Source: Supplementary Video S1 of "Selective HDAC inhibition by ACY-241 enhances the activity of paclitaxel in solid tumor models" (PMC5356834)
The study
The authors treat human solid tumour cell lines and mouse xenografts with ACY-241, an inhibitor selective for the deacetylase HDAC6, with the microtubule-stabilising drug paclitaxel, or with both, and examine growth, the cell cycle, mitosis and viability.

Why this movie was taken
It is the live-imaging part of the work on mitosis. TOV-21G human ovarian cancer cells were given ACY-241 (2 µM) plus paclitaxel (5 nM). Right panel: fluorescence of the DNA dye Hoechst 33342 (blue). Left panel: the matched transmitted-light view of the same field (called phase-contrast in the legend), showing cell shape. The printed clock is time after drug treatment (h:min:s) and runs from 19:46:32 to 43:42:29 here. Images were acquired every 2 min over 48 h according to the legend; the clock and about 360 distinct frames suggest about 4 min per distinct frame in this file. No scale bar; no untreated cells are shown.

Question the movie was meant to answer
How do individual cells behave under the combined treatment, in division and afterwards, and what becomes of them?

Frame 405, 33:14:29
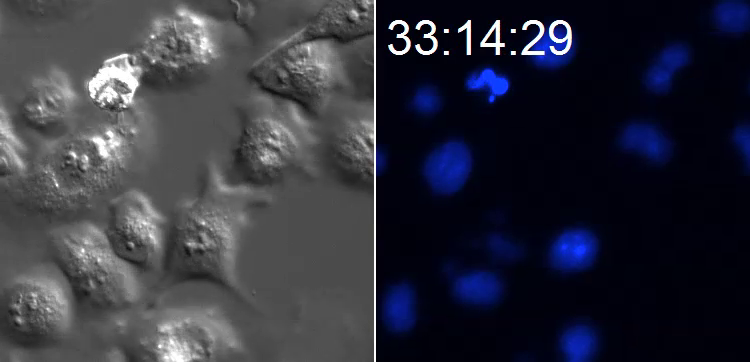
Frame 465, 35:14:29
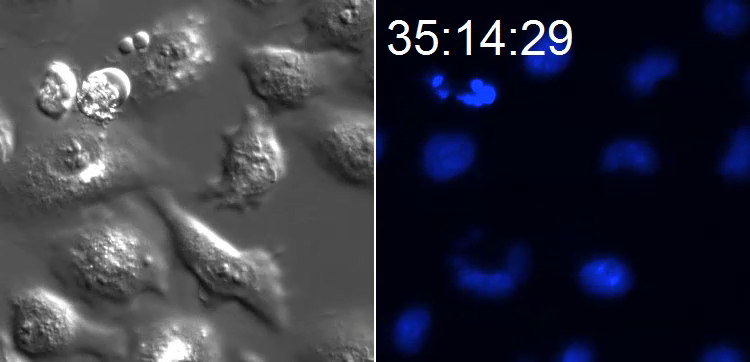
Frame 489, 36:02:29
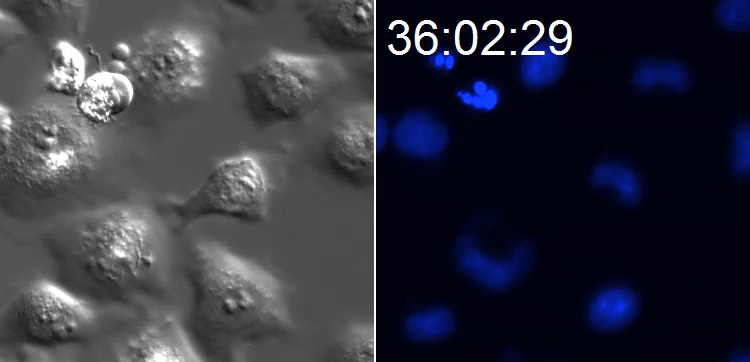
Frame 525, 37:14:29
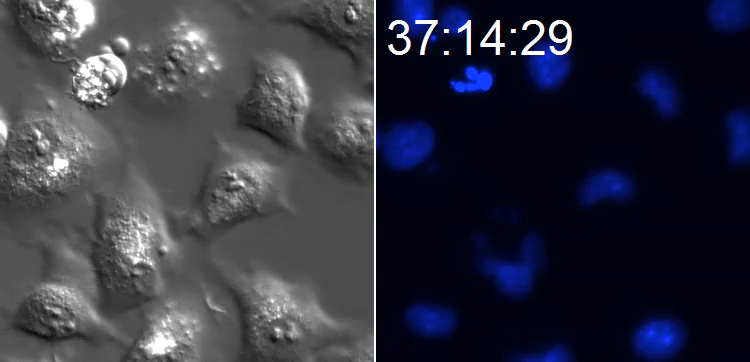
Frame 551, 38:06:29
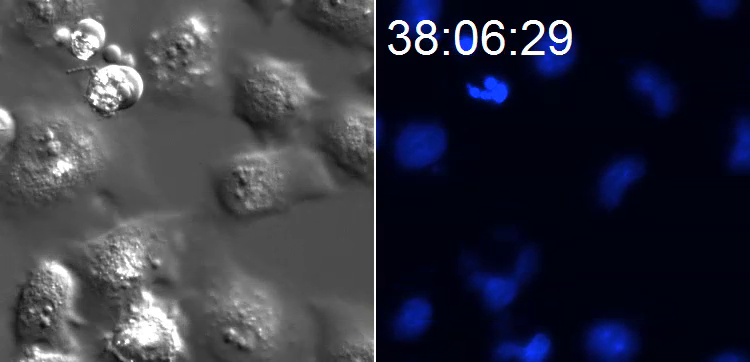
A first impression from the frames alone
Daughters merge about 7 h after cleavage, and all their DNA then condenses together at death. Frames: the two bodies looked separate until 33:14 and shared one outline by about 33:34. At 42:46-42:58 the whole horseshoe of DNA drew together and brightened within minutes, with no dim lobe left behind. Inference: this joint condensation is independent evidence for one shared cytoplasm rather than overlapping cells. Late regression through a persistent bridge is likeliest; true fusion or entosis is less likely. The DNA already formed an incomplete ring across the two bodies at 32:42-32:46, so mixing may predate the merged outline. Early furrow regression is familiar, but a merger this late after re-spreading deserves a second look.

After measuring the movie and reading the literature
Daughter cells merge seven hours after dividing
In one cell treated with both drugs, daughters of a faulty three-way division spread out apart, became one multinucleated cell about seven hours later and died as one cell; the paper itself reports this fusion and death.

Two limits come first. DNA that looks continuous does not prove that cells have merged here: a dead neighbour overlapping the same cell gave a saddle measure of 0.91-0.99, as high as the merger itself. And that neighbour's DNA could not be masked out at the moment of death, so the joint condensation is judged by eye.

With that said, the first reader's description holds, for one cell. The central cell splits three ways at about 26:06. Two bodies re-merge within some 36 minutes; the third stays tethered by a strand visible to about 27:18. The products spread, then touch again. A dark seam lies between them in 7 of 7 measured frames up to 33:22, weakens from 33:26, and is gone in 3 of 3 from 33:42, about 7.5 h after cleavage. The saddle between DNA lobes rises from 0.22-0.39 to 0.85-0.97 at 33:26, which agrees but would not suffice alone. The earlier DNA ring at 32:42 has a saddle of only 0.13-0.17 and an intact seam, so it is not evidence of earlier mixing.

One outline is seen in 24 of 24 frames sampled over the next hours. At 42:46-42:58 the cell rounds up, and the horseshoe of DNA contracts, brightens and then fragments. No separate dim lobe remains, though a haze does, and the count of mid-grey pixels hardly fell. This fits one shared cytoplasm; it does not prove it independently.

I favour late regression through an uncut bridge (about 60%) over true membrane fusion (20%) or mere overlap (15%). No marker tests any of these, and no untreated or single-drug movie exists, so mechanism, frequency and drug effect are untested.

The event is in the source paper. Its text says that this cell's daughters 'then fused into one large, multinucleated cell that eventually died 17 hours after entering anaphase', and Supplementary Figure S5B circles it at 26:36, 33:16 and 43:44. The nearest other report is of chrysotile-treated RPE-1 cells whose daughters 'approached and fused' after 7 h in cytokinesis. What is left as new is the frame-level timing of one event, and a caution about reading fusion from overlapping DNA.

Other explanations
1) Membrane fusion after complete abscission: about 20%. For: no bridge seen for 6 h, merger after contact, fast seam loss. Against: a strand had recently joined these sisters. Untested.

2) Overlap without shared cytoplasm: about 15%. For: overlapping separate cells reach DNA saddles of 0.91-0.99, as high as the merger's 0.85-0.97. Against: seam lost, no second outline in 24 sampled frames, joint rounding.

3) Entosis: about 4%. Against: no vacuole or crescent seen, and no lobe degraded first.

4) Splice or decoding artefact: about 1%. Against: changes are gradual across consecutive frames.

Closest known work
PMC5356834 (source, opened): same cell, event and fate.

PMC4891019 (opened at passages), nearest other: chrysotile-treated RPE-1; 'After 7 h in cytokinesis, the cells approached and fused, generating one binucleated cell', and multipolar divisions 'often followed by cell fusion'. Same sequence and delay; differs in agent, and the midbody was seen.

PMC6721694 (opened at passages): heat-stressed cancer cells; cytokinesis failure and cell fusion, mean fusion duration 123.5 and 46.9 min; cites regression after lagging chromosomes.

PMC11090133 (opened at passages): late cytokinetic regression in hepatocyte organoids.

PMC5438690 (opened at passages): failed daughter separation in spheroids.

PMC11203710, PMC2289843 (opened at passages): multipolar spindles or segregation; no late merger in the passages read.

PMC12217976 (not opened; search abstract only): cells with unresolved bridges abandon cytokinesis.

Left as new: only the frame-level timing of this one event.

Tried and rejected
DNA continuity as proof of merger: rejected; the dead-neighbour control reaches 0.99, while a touching live pair stays at 0.08-0.76 in 20 frames. Control in a check: withdrawn for mispaired peaks. Saddle of 1.0 at 419-425: withdrawn, seed on a slope. DNA ring at 32:42 as earlier mixing: rejected. Masking the dead neighbour at death: failed at 693-697. Total Hoechst as conserved: unusable because of saturation, focus and neighbours. Relative DIC dip: too noisy to time the merger. Searches in checks gave no direct report of late sister merger under HDAC6 inhibition or low paclitaxel.

